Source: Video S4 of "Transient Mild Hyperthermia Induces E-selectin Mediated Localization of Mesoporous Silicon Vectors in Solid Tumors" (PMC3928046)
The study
The authors grow human SUM159 or MCF-7 breast tumours in the mammary fat pad of athymic nude mice. They warm the tumours mildly (about 42°C for 20 min, near-infrared laser plus gold nanorods) and use intravital microscopy to study blood flow and the behaviour of injected silicon particles.

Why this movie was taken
It illustrates the red blood cell tracking used to measure cell velocity and wall shear rate. It shows a SUM159 tumour exposed by a skin flap in an anaesthetised mouse. Green is 70 kDa FITC-dextran, injected to outline the vessels. Blue to purple is the mouse's own red blood cells, labelled with a far-red lipophilic dye (DiD in the methods, DiI in the caption) and re-injected; about 3-5% of red cells are labelled. Single view, laser scanning confocal, optical slice 7.1 µm. Velocity videos were acquired at 30 frames per second with a 4x objective and 3x digital zoom, but it is not stated whether this file keeps that rate or zoom. Not stated: whether this tumour was heated, and the time after treatment. No clock or scale bar.

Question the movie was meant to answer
How do labelled red blood cells move through the tumour's vessels?

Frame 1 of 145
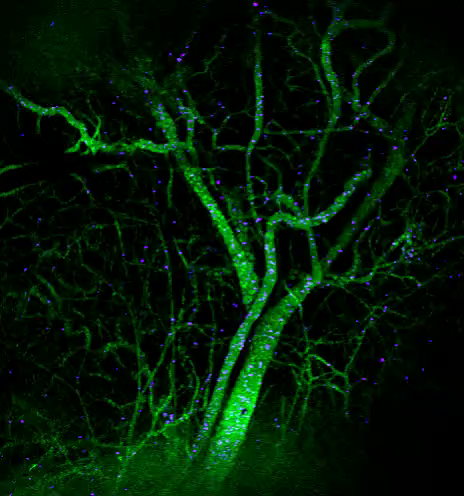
This is the blood supply of a SUM159 breast tumour, where large feeding and draining vessels connect to a fine, irregular microcirculation. FITC-dextran marks the plasma: at 70 kDa it stays mostly inside vessels with intact walls, though tumour vessels often leak. The mouse's dye-labelled red cells act as sparse tracers, perhaps one cell in 20 to 30, so individuals can be followed within an otherwise crowded stream. Pressure difference drives the flow, while vessel diameter, branching and blood viscosity set its resistance. Cell speed together with vessel diameter gives the wall shear rate, which with viscosity sets the drag that endothelium senses and that circulating particles must withstand to adhere.

At this moment the larger vessels are open and filled with blood. Plasma outlines two adjacent trunks, one clearly wider, probably a vein beside its artery, although only flow direction could support that. Labelled cells crowd both trunks and their main branches, and the plasma looks mottled, probably because unlabelled cells exclude dextran. The thin, winding vessels alongside hold only scattered labelled cells, some with no clear plasma outline, probably in faint or partly out-of-slice capillaries. Faint haze around the trunk base could be leaked dextran or out-of-focus vessels. One frame cannot show which cells are moving.

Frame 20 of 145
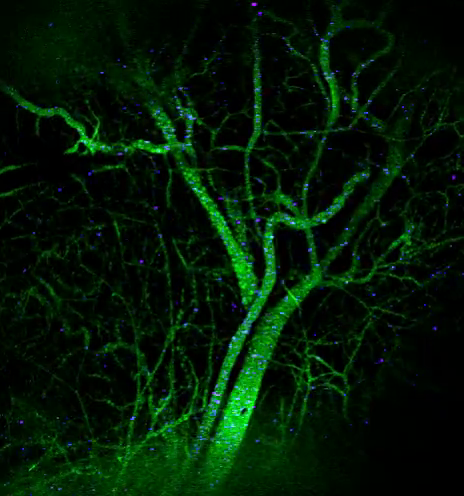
Blood moves through this network at very different speeds, and in the slower vessels its direction can be read. In the broad upper part of the slender vessel, above its crossing with the thin cross-connection, labelled cells creep toward the tumour's far side by only about a sixth of the vessel's width per frame. In the left-hand large vessel cells travel away from the narrow trunk, about half a vessel width per frame, so this vessel supplies the branches beyond it. In the wide trunk the cells change too fast to follow one by one, but their patterns match best with a displacement toward the trunk base, as expected of a draining vein. The narrow trunk is too fast to read. Vessel outlines hold steady, with no visible dilation or constriction.

Some labelled cells behave differently. Several, scattered among the fine vessels and at the tumour's edge, keep the same position throughout while others nearby come and go. They are probably held up in narrow or poorly perfused capillaries, or have escaped from vessels; uneven capillary flow is common in tumours.

A small plasma-free spot in the wide trunk also stays put as blood passes. It is therefore not a drifting cell, but could be an adherent leukocyte or something above the vessel blocking light.

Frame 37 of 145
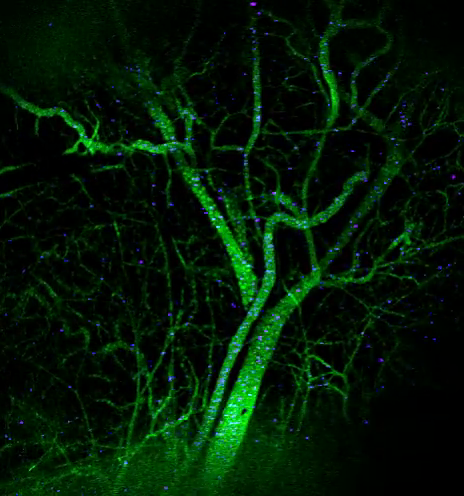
Blood keeps flowing through the major vessels, with no sign of dilation or constriction, but part of the network runs very slowly. In the upper part of the slender vessel a labelled cell that began near the cross-connection can be followed toward the far side over the whole interval, covering only about two vessel widths. In the left-hand large vessel a slow group of cells moves away from the narrow trunk, and from about frame 23 one cell rests at that vessel's edge while others pass, probably slowed or briefly caught at the wall.

Labelled cells sometimes appear in small groups, as in the faint far stretch of the wide trunk's branch now, and are absent there at other moments. With so few cells labelled, chance spacing is enough to produce such groups.

The same isolated cells remain fixed among the fine vessels, as does the plasma-free spot, which strengthens the case that these are held in place rather than moving slowly.

The left-hand large vessel begins abruptly where the narrow trunk crosses it, so it probably rises from below the optical slice. Because its cells run outward from there into the left-hand side branch and the fading vessel beyond, it acts here as a distributing vessel and does not drain into the wide trunk.

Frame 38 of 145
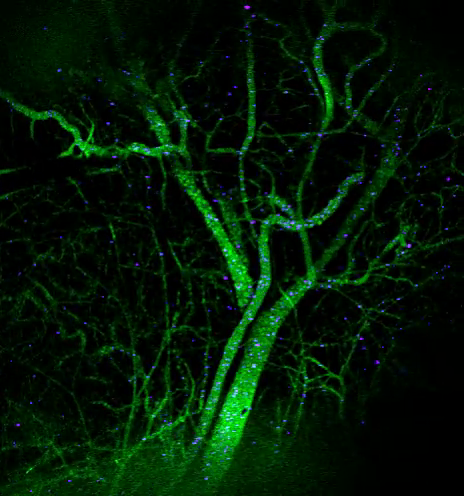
The tumour lurched as a whole over this single-frame step. Vessels shifted together sideways, about twice as far at the far branches as at the trunk base, without changing width, so this is displacement rather than vasomotion. Regular breathing would be expected to recur, and nothing similar came in the preceding frames, so a gasp, twitch or other single disturbance is a better guess. Velocity tracking has to separate such motion from blood flow.

The shift also works as a test. Isolated labelled cells seen earlier, including those beside the trunks, at the tumour's edge and in the fine network, travelled with the tissue. They are therefore held within it, whether lodged in capillaries or outside vessels. The plasma-free spot did not follow: the wide trunk slid beneath it, leaving it at the vessel's edge. This argues against the adherent leukocyte I suggested, and for something blocking light outside the moving tissue.

Flow continues. In the trunks labelled cells rearrange too much to match one by one, but in the slow upper slender vessel and the inner stretch of the left-hand side branch the same cells can be recognised before and after, having moved only slightly along their vessels. No long gap in time is therefore hidden in this step.

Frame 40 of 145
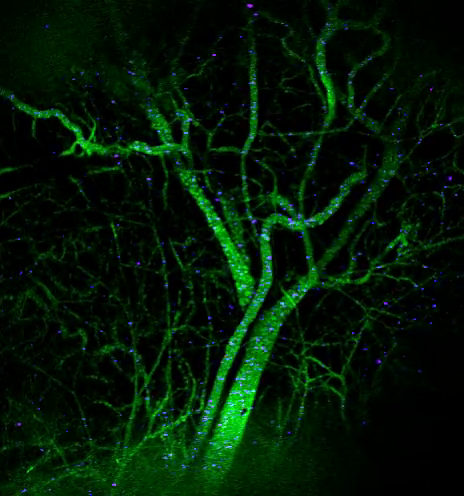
Red cells keep streaming through the open trunks and branches, and the labelled-cell patterns in the fast vessels have been replaced by the end of this interval. The group of labelled cells in the faint far stretch of the wide trunk's branch has thinned, and a bright cell in a smaller side branch is gone, so both were probably in transit. The slow cells in the upper slender vessel are still recognisable. Vessel widths do not visibly change.

Several isolated cells, including the one beside the narrow trunk's bend, stay put relative to nearby vessels while the tissue shifts partly back, which supports their being lodged or extravascular. The plasma-free spot again does not follow.

The exchange is not spread evenly over the interval: cells and plasma mottling are identical in the first two frames, then change together. Blood would not stop everywhere with its texture frozen, so this is a repeated frame. The same copy has occurred at every fifth frame so far, a pattern of video conversion, so cell steps must be counted between distinct frames only.

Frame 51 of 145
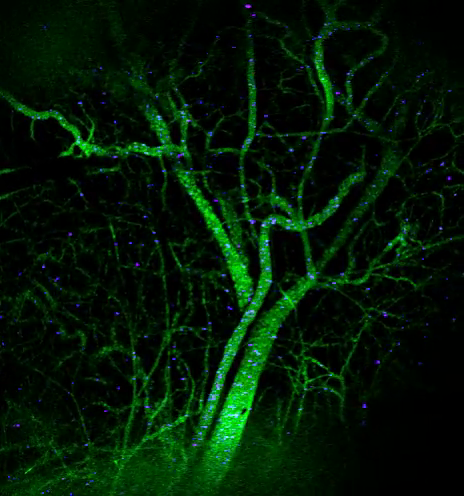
Held cells turn out not to be permanent: near frame 46 two of them leave and another settles. The cell resting at the edge of the left-hand large vessel moves off, and one in the gap between that vessel and the straight vessel disappears, while a labelled cell comes to rest at the left-hand vessel's lower end, beside the narrow trunk. Brief arrest at a wall or in a slow corner of the stream would explain all three. Most other isolated cells, including the one beside the narrow trunk's bend and those at the tumour's far edge, stay put and move only with the tissue.

Blood also perfuses the fine network where dextran barely outlines a vessel. Many labelled red cells appear in the dark gaps between clear vessels and are gone by the next sampled moment. Cells that had leaked into tissue would not clear so quickly, so these are probably passing through capillaries too faint to see or partly outside the optical slice.

Directions are unchanged. Cells run outward in the left-hand large vessel and its side branch, creep toward the far side in the upper slender vessel, and match best with movement toward the base in the wide trunk. Calibres stay steady.

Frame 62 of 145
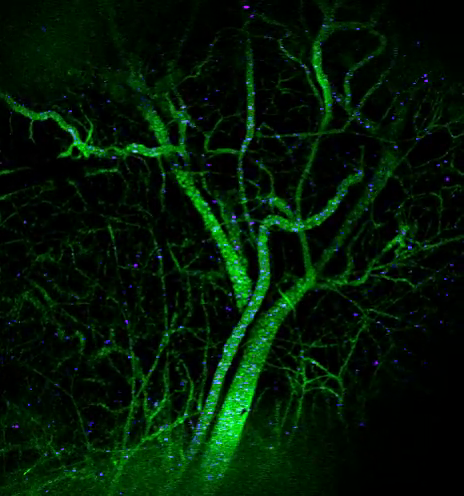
Flow in the slowest vessels is now almost stopping. In the upper part of the slender vessel labelled cells that had been creeping toward the far side slow to a near standstill, and bright cells in the inner stretch of the left-hand side branch park in place. The vessels stay open, so this is probably a loss of the pressure difference along them rather than closure. Flow elsewhere persists: the left-hand large vessel and the outer part of its side branch still carry cells outward, and the wide trunk still drains toward its base.

Below its crossing with the cross-connection the same slender vessel behaves differently, with cells matching best to fast movement toward the narrow trunk's branch point. Blood therefore divides at or near that crossing, some running quickly down and some barely moving up. Its gaps and small groups of labelled cells are no larger than sparse labelling gives by chance.

Most labelled cells between the clear vessels again come and go. The cell at the narrow trunk's bend, the one at the lower end of the left-hand large vessel and several in the fine network and at the tumour's edge move only with the tissue, so they remain lodged or extravascular.

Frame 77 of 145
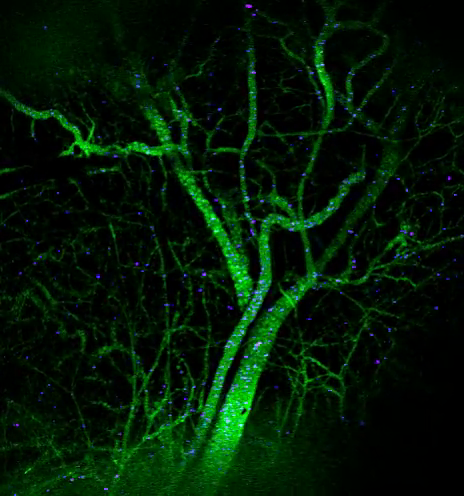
Blood in the upper slender vessel reverses direction. Labelled cells that had been moving toward the tumour's far side come to rest around frames 65 to 70, then start back along the same vessel toward the cross-connection; one can be followed as it stops and returns about a vessel width. The mottling left by unlabelled cells turns with it, so the whole column reverses rather than one cell drifting. The wall neither closes nor narrows, so the pressure difference along this segment has probably changed sign, as can happen in a connecting vessel with similar pressures at both ends. What shifted the pressure is not visible.

In the inner stretch of the left-hand side branch cells are parked for much of the interval and begin to move outward again near its end. Both changes suggest that a regional redistribution of flow is under way, though their link is a guess. The left-hand large vessel keeps sending cells outward and the wide trunk keeps draining toward its base.

The straight vessel carries about three times as many labelled cells per length as the lower slender vessel. Its wider lumen accounts for part of this; uneven splitting of red cells upstream could supply the rest. The held cells at the narrow trunk's bend, the tumour's edge and the left-hand network stay.

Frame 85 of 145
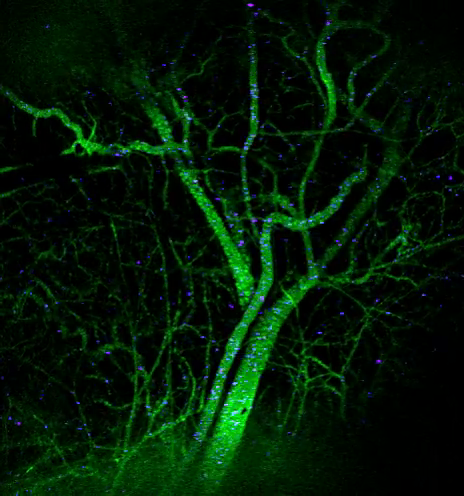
The reversed stream in the upper slender vessel gains speed. Its labelled cells now all move away from the far side, toward the crossing with the cross-connection, by about a fifth of the vessel's width per frame, with no narrowing of the vessel. The left-hand large vessel also runs faster, sending cells outward by roughly one vessel width per frame, and the parked cells in the inner stretch of its side branch are carried outward again. Faster flow in several connected vessels without a calibre change points to a rise in driving pressure or an easing of resistance outside the visible field, probably, rather than local vasomotion.

Several labelled cells appear along the thin cross-connection early on and most are soon gone, consistent with intermittent transit. Labelled cells also look briefly stronger throughout the field at that point; a change this widespread is more likely a detection effect than a wave of blood.

The straight vessel keeps more labelled cells than the lower slender vessel, and the small rises and falls in each are no more than chance labelling gives. Most held cells at the tumour's edges, in the left-hand network and near the narrow trunk's bend remain, displaced only with the tissue.

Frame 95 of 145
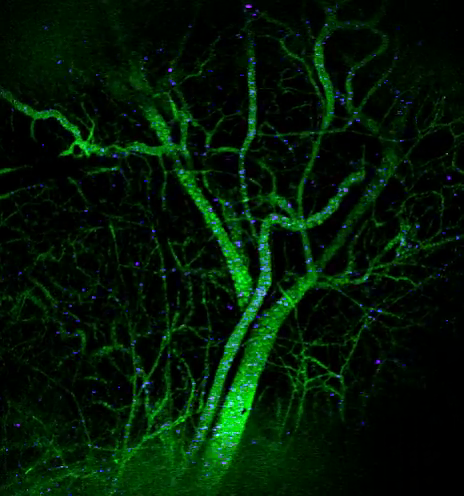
The reversed flow strengthens. Labelled cells in the upper slender vessel run toward the cross-connection by nearly half the vessel's width per frame, more than twice as fast as shortly before, and the previously stagnant column is being replaced from the far side. The left-hand large vessel continues to carry cells outward at about one vessel width per frame. Vessels remain open and none narrows, so the change still looks like altered pressure across the network rather than closure.

The near limb of the far-side loop behaves as a backwater. A short line of labelled cells there has hardly shifted, although plasma fills the limb, so red cells can stand in a patent vessel when little pressure acts along it.

Beside the loop, a small group of labelled cells is visible late in the interval in a gap with little dextran outline. Cells there were sparse at the start, so these probably entered through a faint or partly out-of-slice capillary.

Isolated cells at the tumour's edges and in the left-hand network remain held, shifting only slightly with the tissue. The wide trunk's cells are renewed too fast to follow singly.

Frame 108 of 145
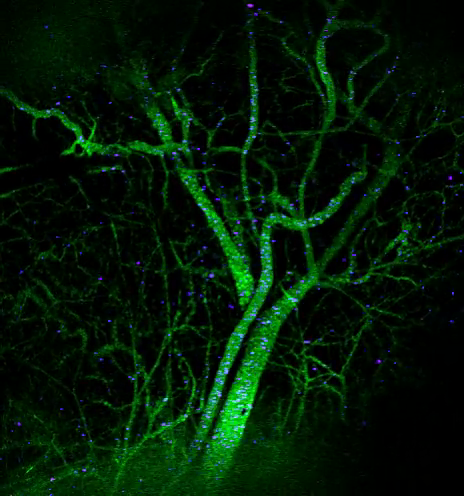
The far side now feeds the slender vessel steadily. Cells in its upper part keep running toward the cross-connection, and a labelled cell that had stayed near the vessel's far-side end since early in the movie is gone after about frame 105, probably swept off by the returning stream. In the near limb of the loop the line of slow cells, which had crept a little toward the far side, stops advancing. Flow can thus restart in one vessel while its neighbour stays almost stagnant.

The small group noted in the gap near the loop has dispersed, which supports passage through a faint capillary over lasting arrest.

The left-hand side branch carries more labelled red cells mid-interval than at either end, and the thin cross-connection gains several for a moment and then mostly empties. Their plasma columns stay open at unchanged width, and chance labelling is enough to explain such counts. The branch's cells travel outward throughout, as do those of the left-hand large vessel.

Isolated cells at the tumour's edges and elsewhere in the left-hand network keep their places relative to nearby vessels, so they remain lodged or extravascular.

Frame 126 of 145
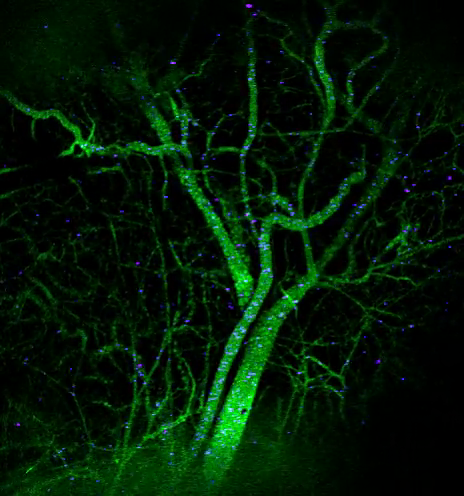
Blood now runs through the upper slender vessel in the reverse of its original direction at its fastest yet. A close group of labelled cells enters from the far side and passes down to the cross-connection within about ten frames, covering roughly two thirds of the vessel's width per frame. This exceeds the early outward creep several-fold, so the segment has gone from near stagnation to brisk perfusion with no closure or constriction. The left-hand large vessel likewise holds its faster outward flow. In the near limb of the loop the slow cells begin to slip back, the same change of direction in a far weaker form.

Labelled cells in the faint far stretch of the wide trunk's branch rise from a few to a loose group, while the thin vessel beside the far-side loop goes from several to almost none. Both stay outlined by plasma, and sparse labelling alone gives swings of this size, so they need not mean that either branch opened or closed.

The cells beside the narrow trunk's bend, between the left-hand large vessel and the straight one, and at the tumour's edges keep their places throughout. The faster flow nearby has not dislodged them, so they remain lodged or extravascular.

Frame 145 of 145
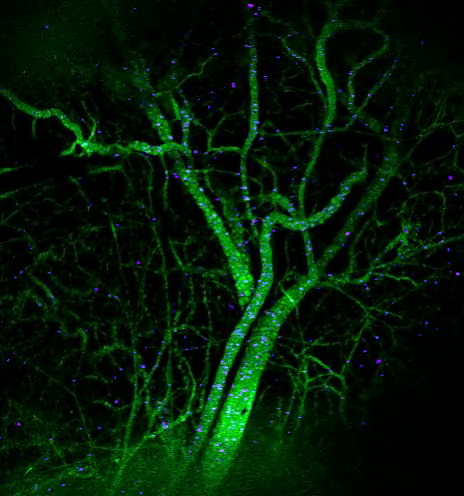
The reversed flow persists to the end. Another cluster of labelled cells moves through the upper slender vessel from the far side toward the cross-connection, and can be followed from frame to frame. The few cells in the near limb of the loop slip slowly back the same way. In the inner stretch of the left-hand side branch some cells slow again while still creeping outward, so supply to this branch keeps fluctuating even as the left-hand large vessel continues to feed it.

The group in the faint far stretch of the wide trunk's branch has mostly cleared, and the thin vessel beside the loop holds several labelled cells again. Both keep their plasma outline, and these swings fit chance labelling.

Most isolated cells at the tumour's edges, in the left-hand network and at the narrow trunk's bend end where they were, moving only with the tissue.

Overall, red cells rush through the trunks, move at trackable speed in the left-hand vessels, and in one connecting vessel creep, stop and reverse. The wide trunk drains toward its base, which supports its being a vein; the narrow trunk's direction stays unread. Dextran haze shows no build-up, so leakage is not evident over this interval. Without a stated scale or frame rate, true velocity and wall shear rate cannot be given, and any heating effect is unresolved.

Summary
This SUM159 tumour bed is perfused by two adjacent trunks and a large left-hand vessel, with branches and a fine, irregular capillary network. Pressure drives plasma, marked by FITC-dextran, and red cells through it, while vessel calibre and branching set how they are shared. No clock is given, so times are frame numbers; every fifth frame is a copy, leaving 116 distinct frames.

The vessels stay open without constriction, but flow changes. In the upper part of the slender vessel labelled cells creep toward the tumour's far side (frames 1-60), stop (about 65-70), then reverse and accelerate toward the cross-connection until the end. Cells in the inner left-hand side branch also park (about 51-75) and then move on outward, while flow in the left-hand large vessel roughly doubles. About twenty labelled cells stay put throughout; a few others lodge or leave near frame 46. When the tissue lurches once at frame 38 the held cells travel with it, so they are lodged or extravascular. The plasma-free spot does not follow, so it probably lies outside the tissue. Dextran haze shows no build-up.

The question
Labelled red cells move at very different speeds and not always in a fixed direction. They run toward the base in the wide trunk, by about 1.4 vessel widths per distinct frame, which supports a draining vein. They run outward in the left-hand large vessel, from half to about one vessel width per frame, and on into its side branch. In the upper slender vessel they creep at about a sixth of a width per frame, reverse, and reach about two thirds of a width per frame by frames 108-126. The lower slender vessel carries cells quickly toward the narrow trunk's branch point through at least frame 77, so blood at first diverged at the crossing between the two parts. The narrow trunk and the straight vessel are too fast to read. Moment-to-moment swings in labelled-cell number in small branches match chance labelling. The unstated frame rate and scale prevent true velocity or wall shear rate. With heating status unknown and no comparison, the movie says nothing about a heating effect.

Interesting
1. One open vessel reverses its flow within a single recording. I am confident in the reversal, since labelled cells and plasma mottling turn together, but not in its cause. A connecting vessel with similar pressures at its ends could be tipped by a small change upstream, by tissue movement, or by a plug elsewhere. Red cell flux in other rodent tumours also fluctuates, at least twofold in over half of regions over an hour, and some changes reverse [PMC2033835]. Longer imaging at a known rate, with arterial pressure and breathing recorded, would test this.

2. Several labelled cells keep their places throughout, while others lodge or leave. They could be red cells plugging capillaries, leaked cells, or macrophages that took up labelled cells or dye. I am confident they are immobile, but not of their identity. Depth stacks with endothelial and macrophage labels would separate these.

3. The straight vessel carries about three times as many labelled cells per length as the lower slender one, more than its wider lumen explains. Uneven splitting at branch points, known from in vitro networks [PMC6941945], could leave some tumour regions short of oxygen, but depth within the slice could also contribute. Line scans counting cells per volume, with an oxygen probe, would test it.

